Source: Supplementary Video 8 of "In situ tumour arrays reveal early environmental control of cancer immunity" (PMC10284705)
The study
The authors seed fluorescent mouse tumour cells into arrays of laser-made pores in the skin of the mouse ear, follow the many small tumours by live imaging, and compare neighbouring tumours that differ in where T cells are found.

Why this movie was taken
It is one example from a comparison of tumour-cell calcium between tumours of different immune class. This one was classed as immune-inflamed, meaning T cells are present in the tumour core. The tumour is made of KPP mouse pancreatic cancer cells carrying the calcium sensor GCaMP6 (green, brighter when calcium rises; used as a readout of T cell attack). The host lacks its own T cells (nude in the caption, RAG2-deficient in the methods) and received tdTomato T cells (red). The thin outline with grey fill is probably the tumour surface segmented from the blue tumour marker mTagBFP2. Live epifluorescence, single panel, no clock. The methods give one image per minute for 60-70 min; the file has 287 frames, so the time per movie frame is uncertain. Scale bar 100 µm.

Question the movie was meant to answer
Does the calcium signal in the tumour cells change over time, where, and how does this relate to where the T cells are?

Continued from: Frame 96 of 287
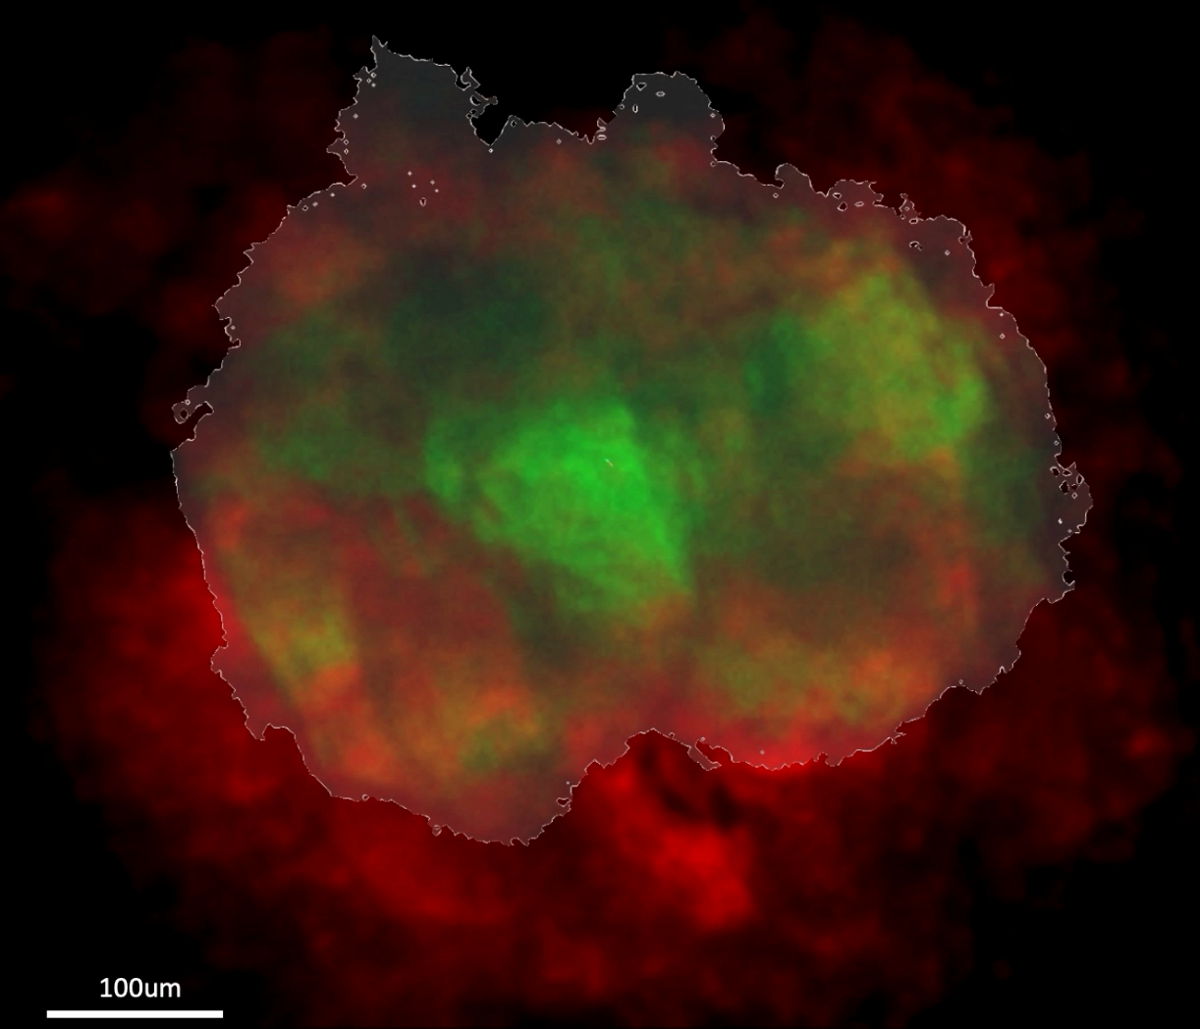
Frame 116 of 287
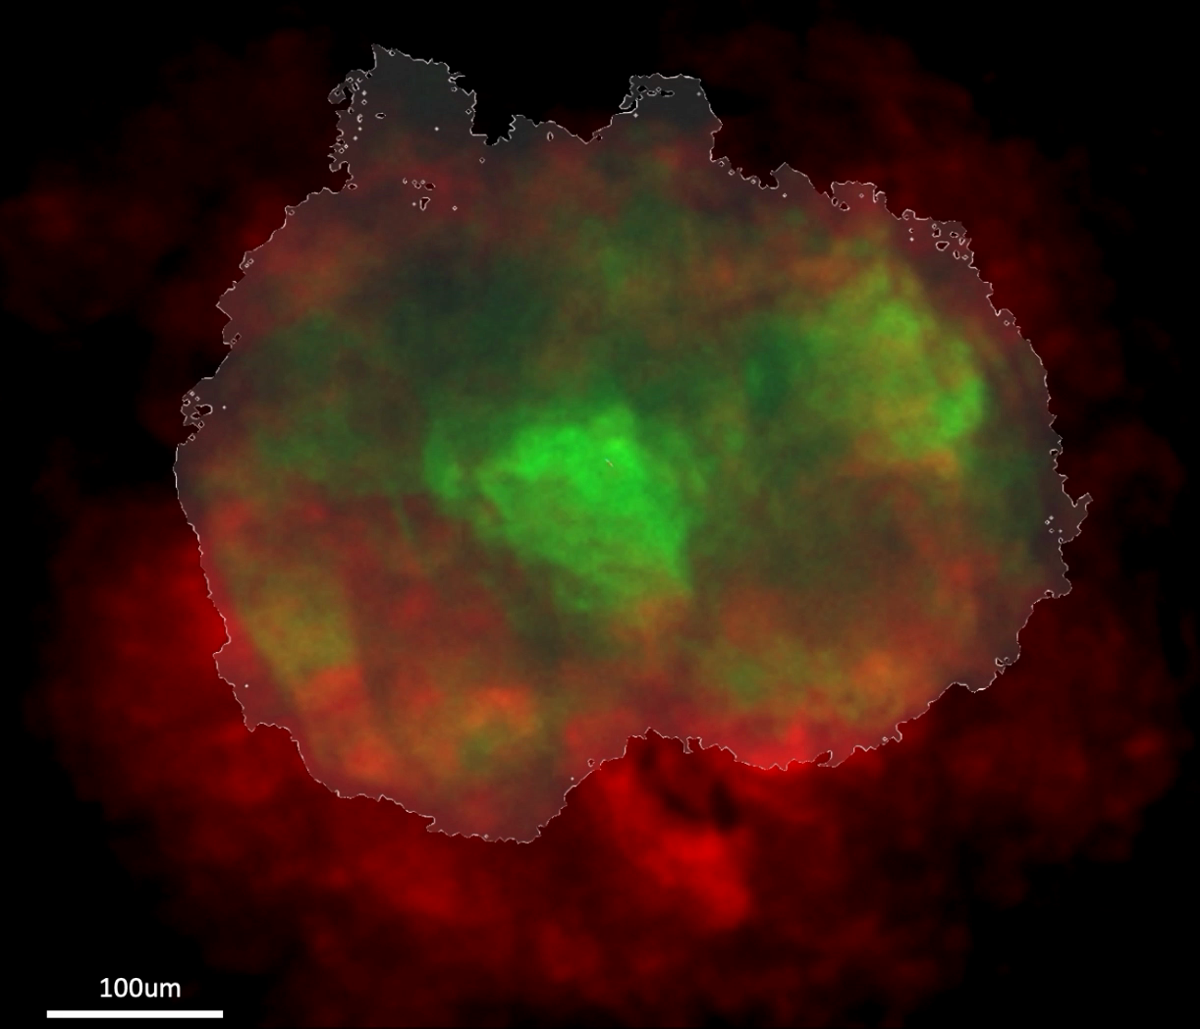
Tumour cells in the core and at one T cell-overlapping flank probably raise their calcium after a quiet stretch. GCaMP6 is nearly steady through frame 111, then brightens at frame 112 along one edge of the core patch and at the outer rim of the flank patch; both stay raised at frame 116. In the core the brightest site moves to another group of cells between these two steps. Fine texture returns in both places, so a focus shift probably contributes and their synchrony need not mean shared signalling, but it would not by itself move the brightest site.

The briefer events are harder to explain by focus. At frame 112, two foci about 20-25 µm across and roughly 85 µm apart, one at the flank patch's lower corner and one nearer the margin, rise by about half and have largely gone by frame 116. Short calcium entry in one or a few cells each fits. T cell signal is strong over both, making perforin hits plausible, but spontaneous firing fits too and no T cells visibly gather.

In the marginal lobe, the tdTomato patch becomes somewhat more distinct while the tumour cells around it show no calcium rise.

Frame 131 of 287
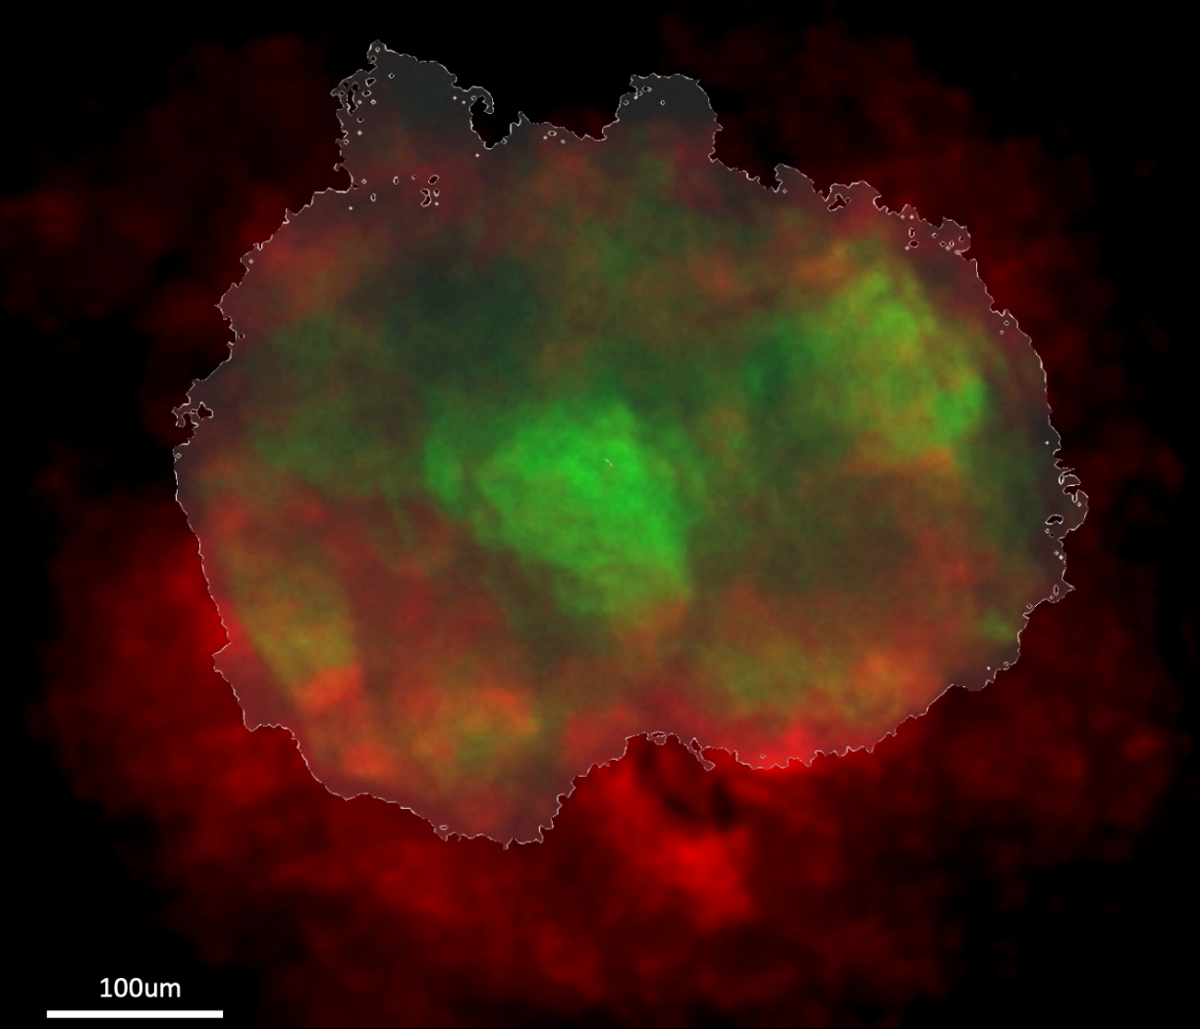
The tumour cells along the core patch edge probably lower their calcium, while cells at the flank, near the margin and beyond the core fire. GCaMP6 at the core edge stays raised through frame 123, drops at frame 124 and is back near its earlier level by frame 131. The flank rim is still bright at frame 124 and softens only by frame 131, so a shared focus shift explains the core drop less well, and the two rises probably were separate.

Inside the flank patch, where tdTomato T cell signal overlaps, a focus about 20-25 µm across, already rising at frame 116, peaks at frames 124-130 and is only partly down at frame 131. This is a slower rise and fall over several recorded images, not a single flash. At frame 124 tumour cells between the core and the margin opposite the cuff also brighten by about 40%, over 40-50 µm, and are back by frame 131. The soft outline suggests several cells or deep ones.

A smaller focus, about 20 µm across and possibly one or two cells, appears at frame 131 near the margin below the flank patch.

Sites with strong and with weak T cell signal thus fire close together in time, without visible gathering of T cells, so perforin hits and spontaneous signalling remain equally possible.

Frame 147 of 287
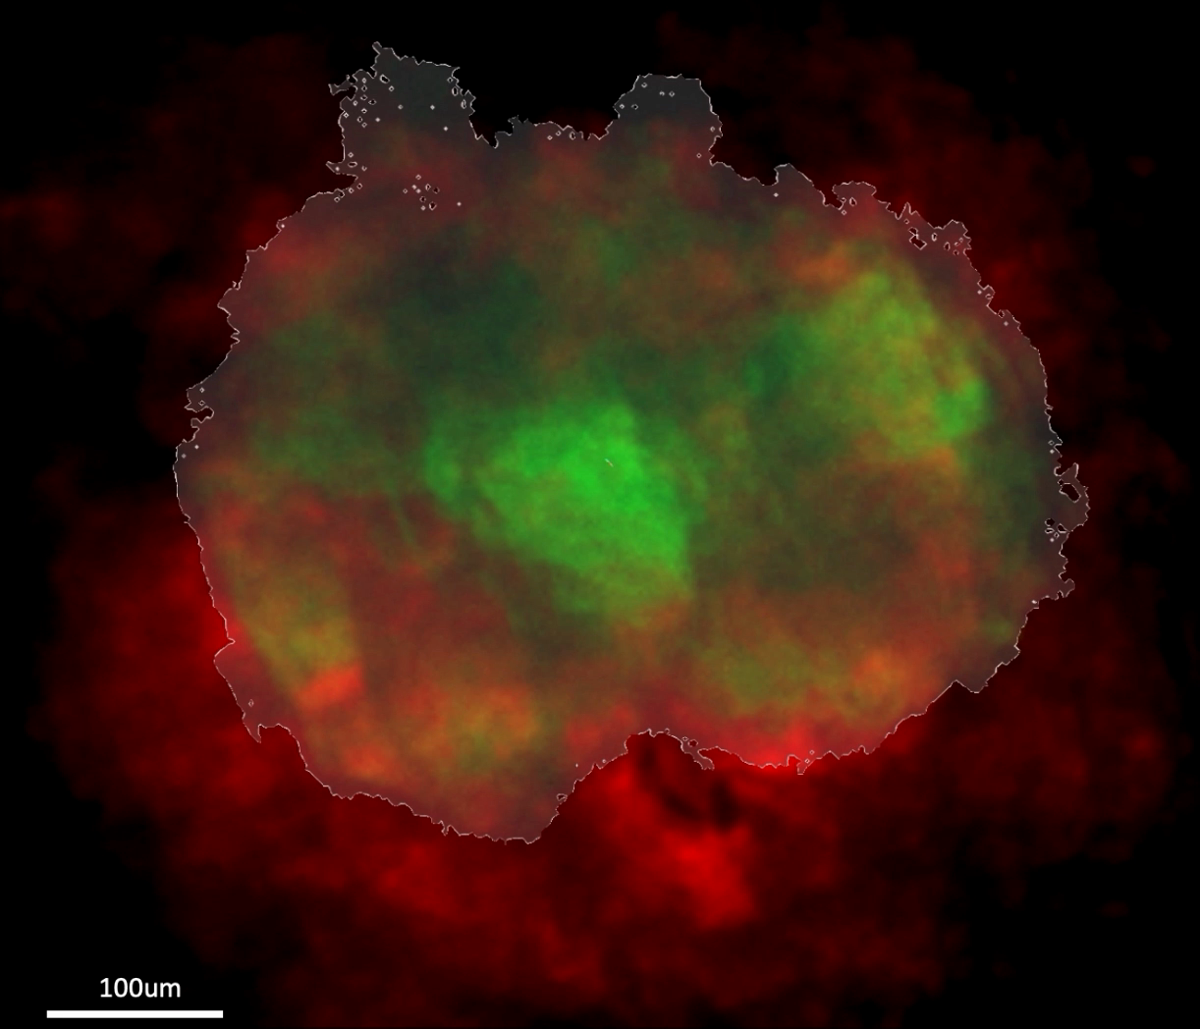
The tumour cell or cells near the margin below the flank patch begin to lower their calcium, and the rest of the tumour is otherwise quiet. Their GCaMP6 focus, about 20 µm across and roughly double its earlier level, holds through frame 139 and at frame 140 loses about a third of its rise, but is still clearly present at frame 147. Because it persists into a second recorded image, the rise probably lasts a minute or more. Calcium entry that stops and is followed by pumping fits, whether from a sublethal perforin hit or spontaneous release; sensor loss from a dying cell could also look like this.

The compact tdTomato T cell group in the marginal lobe becomes brighter and more distinct at frame 140, without a calcium rise in the tumour cells beside it. T cells joining the group, or the group moving nearer the focal plane, would both do this. Texture elsewhere hardly changes, which argues against a general focus shift.

The rise inside the flank patch continues to fade. Tumour cells at the flank patch's outer corner stay bright, as do the core cells, without a new flash. That steadiness suggests much of their signal is baseline rather than ongoing attack.

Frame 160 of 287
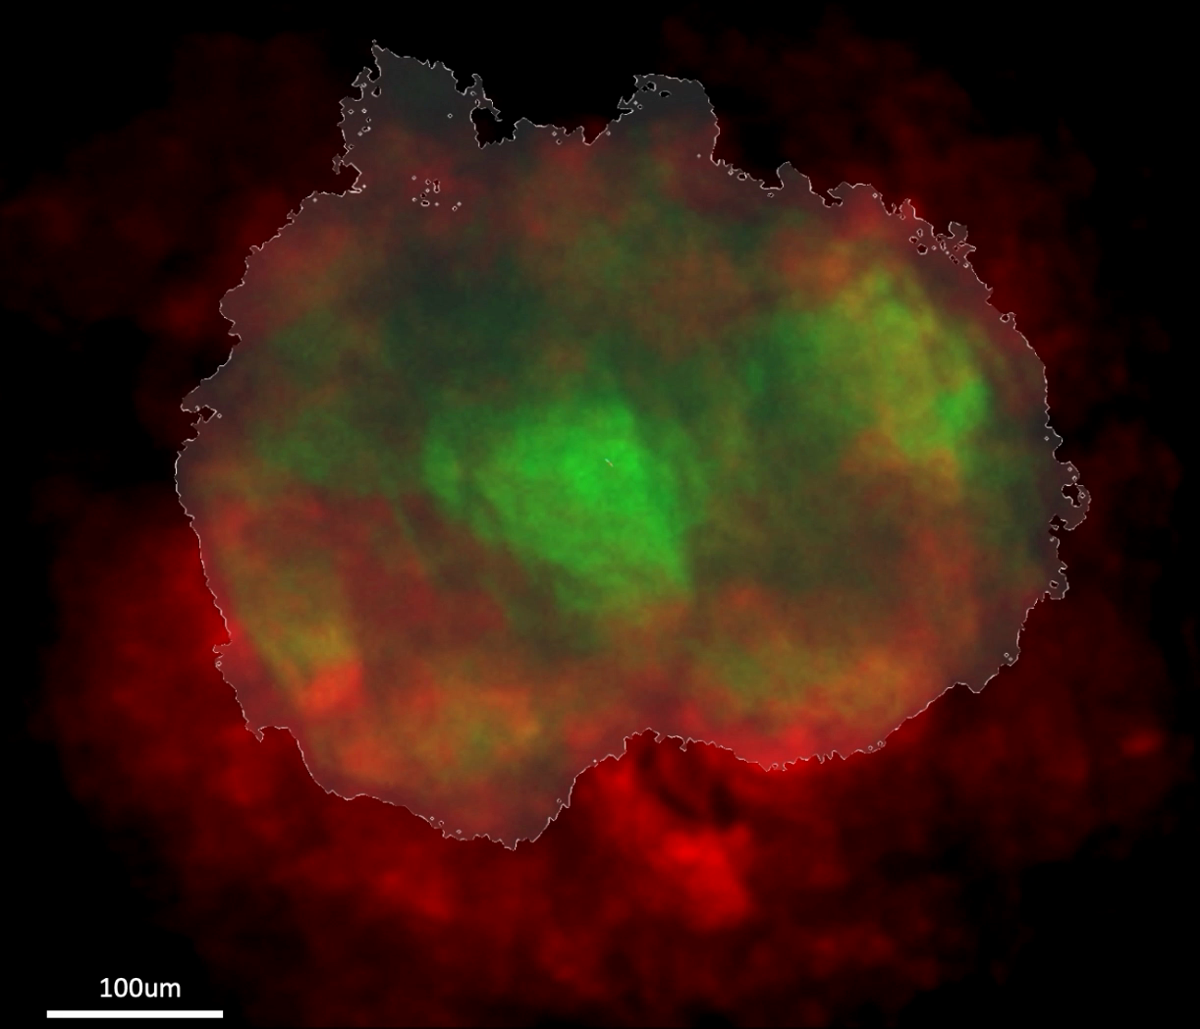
A second tumour cell, or a few, near the margin below the flank patch fires a calcium rise. A GCaMP6 focus about 20 µm across appears at frame 148, roughly 25-30 µm from the fading remnant of the previous one, and has mostly gone by frame 156. The offset suggests a neighbouring cell. ATP or another signal from the first cell could have triggered it, but so could a second perforin hit or independent spontaneous release, and no T cells visibly gather there.

As it ends, tumour cells at the lower edge of the flank patch, where tdTomato T cell signal overlaps, brighten by about a third at frames 156-159 and weaken by frame 160. A weaker rise there had begun at frame 148, before the fine texture sharpened, so a focus change may add to the event but does not explain all of it. The site lies close to the corner cells that rose at frame 112, so the same cells or their neighbours are probably responding again.

The core cells keep their high GCaMP6 level without a strong new focus, and the T cells hold their broad distribution. Recent events thus cluster on the flank side, which suggests locally active cells but does not identify T cells as the trigger.

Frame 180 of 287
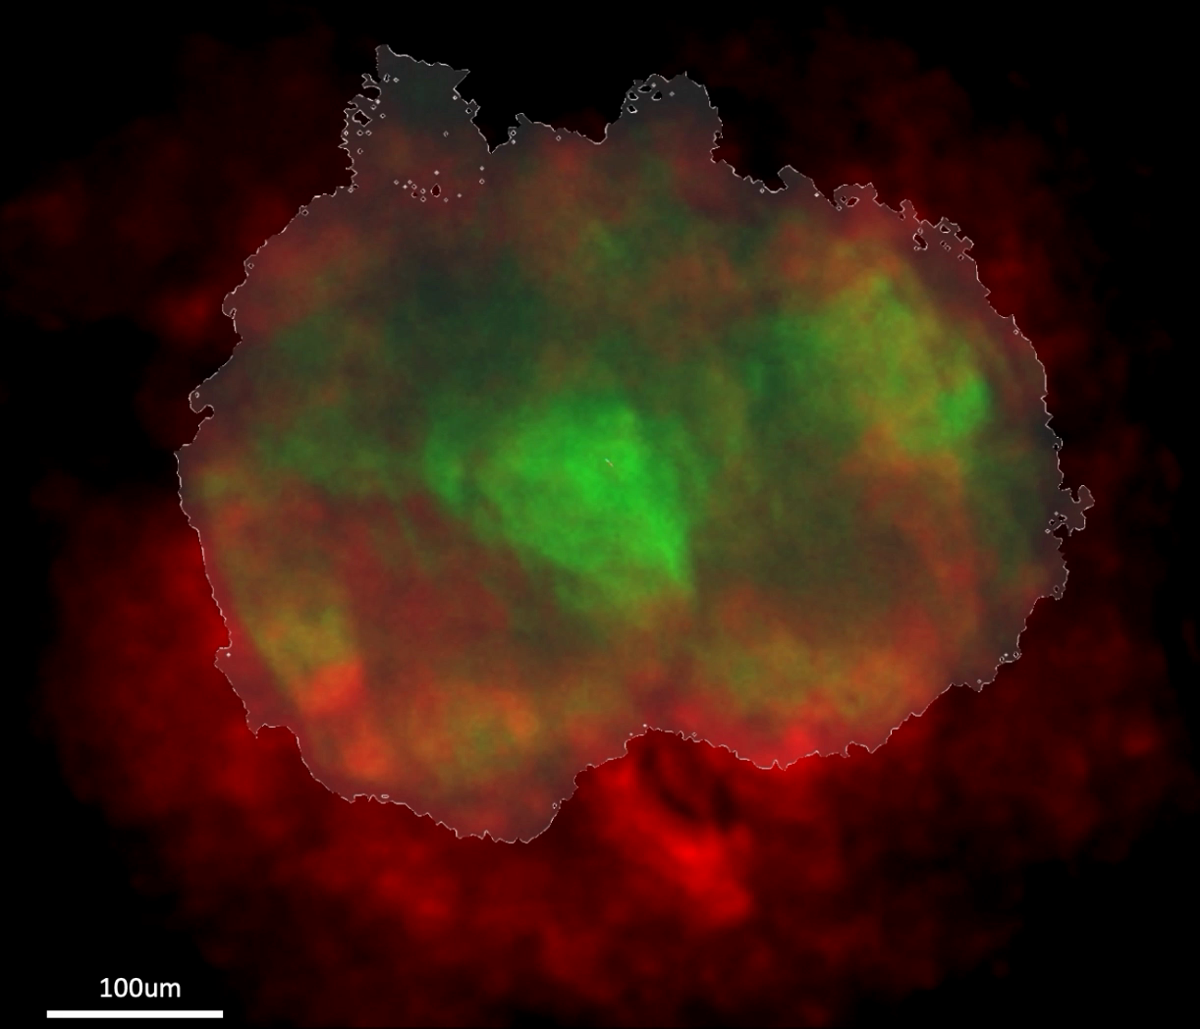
Tumour cells between the core patch and the nearby margin fire a short run of calcium rises. At frame 168, small GCaMP6 foci, together about 20-25 µm across and perhaps one to a few cells, light up about 45 µm outside the core patch. They weaken at frame 176, as another focus appears roughly 85 µm away at the tumour margin; both are fading at frame 180, the marginal one less completely. Sparse sampling may have missed a signal such as ATP passing between them, but no intervening wave is visible, so independent firing is equally possible.

The same two images show a rise of about a quarter inside the core, at the spot that fired at frames 42-46. Cells that rise again at one place, where T cell signal is weak, suit an excitable cell group better than an occasional visitor, though an unseen T cell cannot be excluded.

The marginal focus lies close to the T cell cuff, making a perforin hit plausible there. Yet the clearest T cell change, the tdTomato group growing more distinct in the lower marginal lobe, is about 130-140 µm away and has no matching calcium burst.

By frame 180 weaker rises appear at the core's tapered edge and at the T cell-rich margin; a focus change may contribute.

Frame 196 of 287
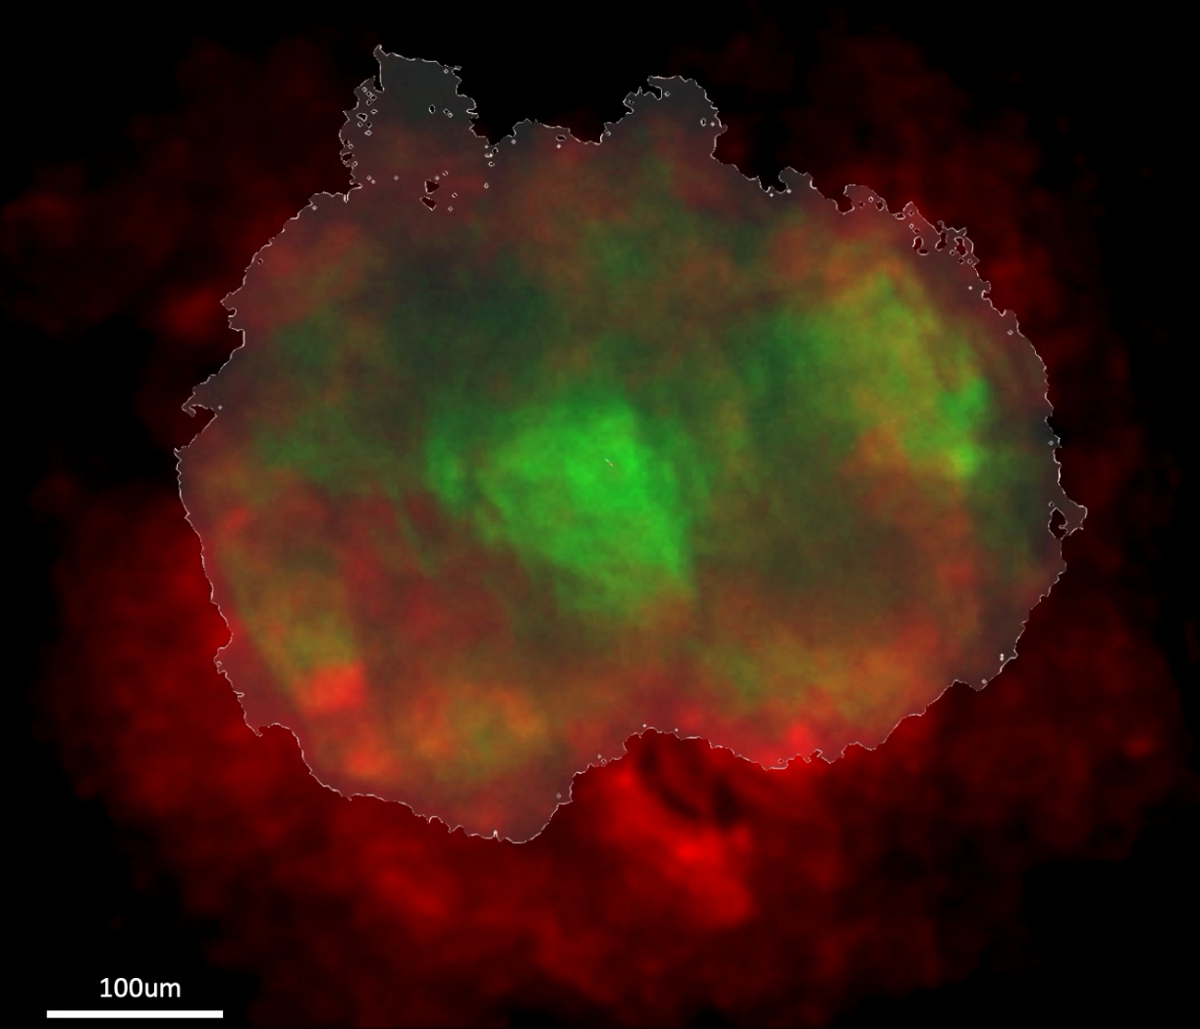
Tumour cells at the lower, outward corner of the flank patch undergo a new calcium rise. A GCaMP6 focus about 15-20 µm across, one or a few cells wide, appears at frame 188, rises by about 60% and is equally bright at frame 196. It lies within about 10 µm of the cells that brightened at frames 112 and 156, so one cell or a few close neighbours probably fire here repeatedly. Fine texture in the flank sharpens over the same step, so a focus change may add to the contrast but is a poor explanation for so local a rise.

The core's tapered edge and the T cell-rich margin lose the raised GCaMP6 signal seen at frame 180, and the run of foci on the other side of the core is over, consistent with calcium clearance.

The new focus borders a band of tdTomato T cells, and repeated hits from a T cell that stays nearby are plausible, but no T cells visibly gather and repetitive spontaneous release fits too. The compact T cell group in the marginal lobe becomes brighter by frame 196, again without a matching calcium rise.

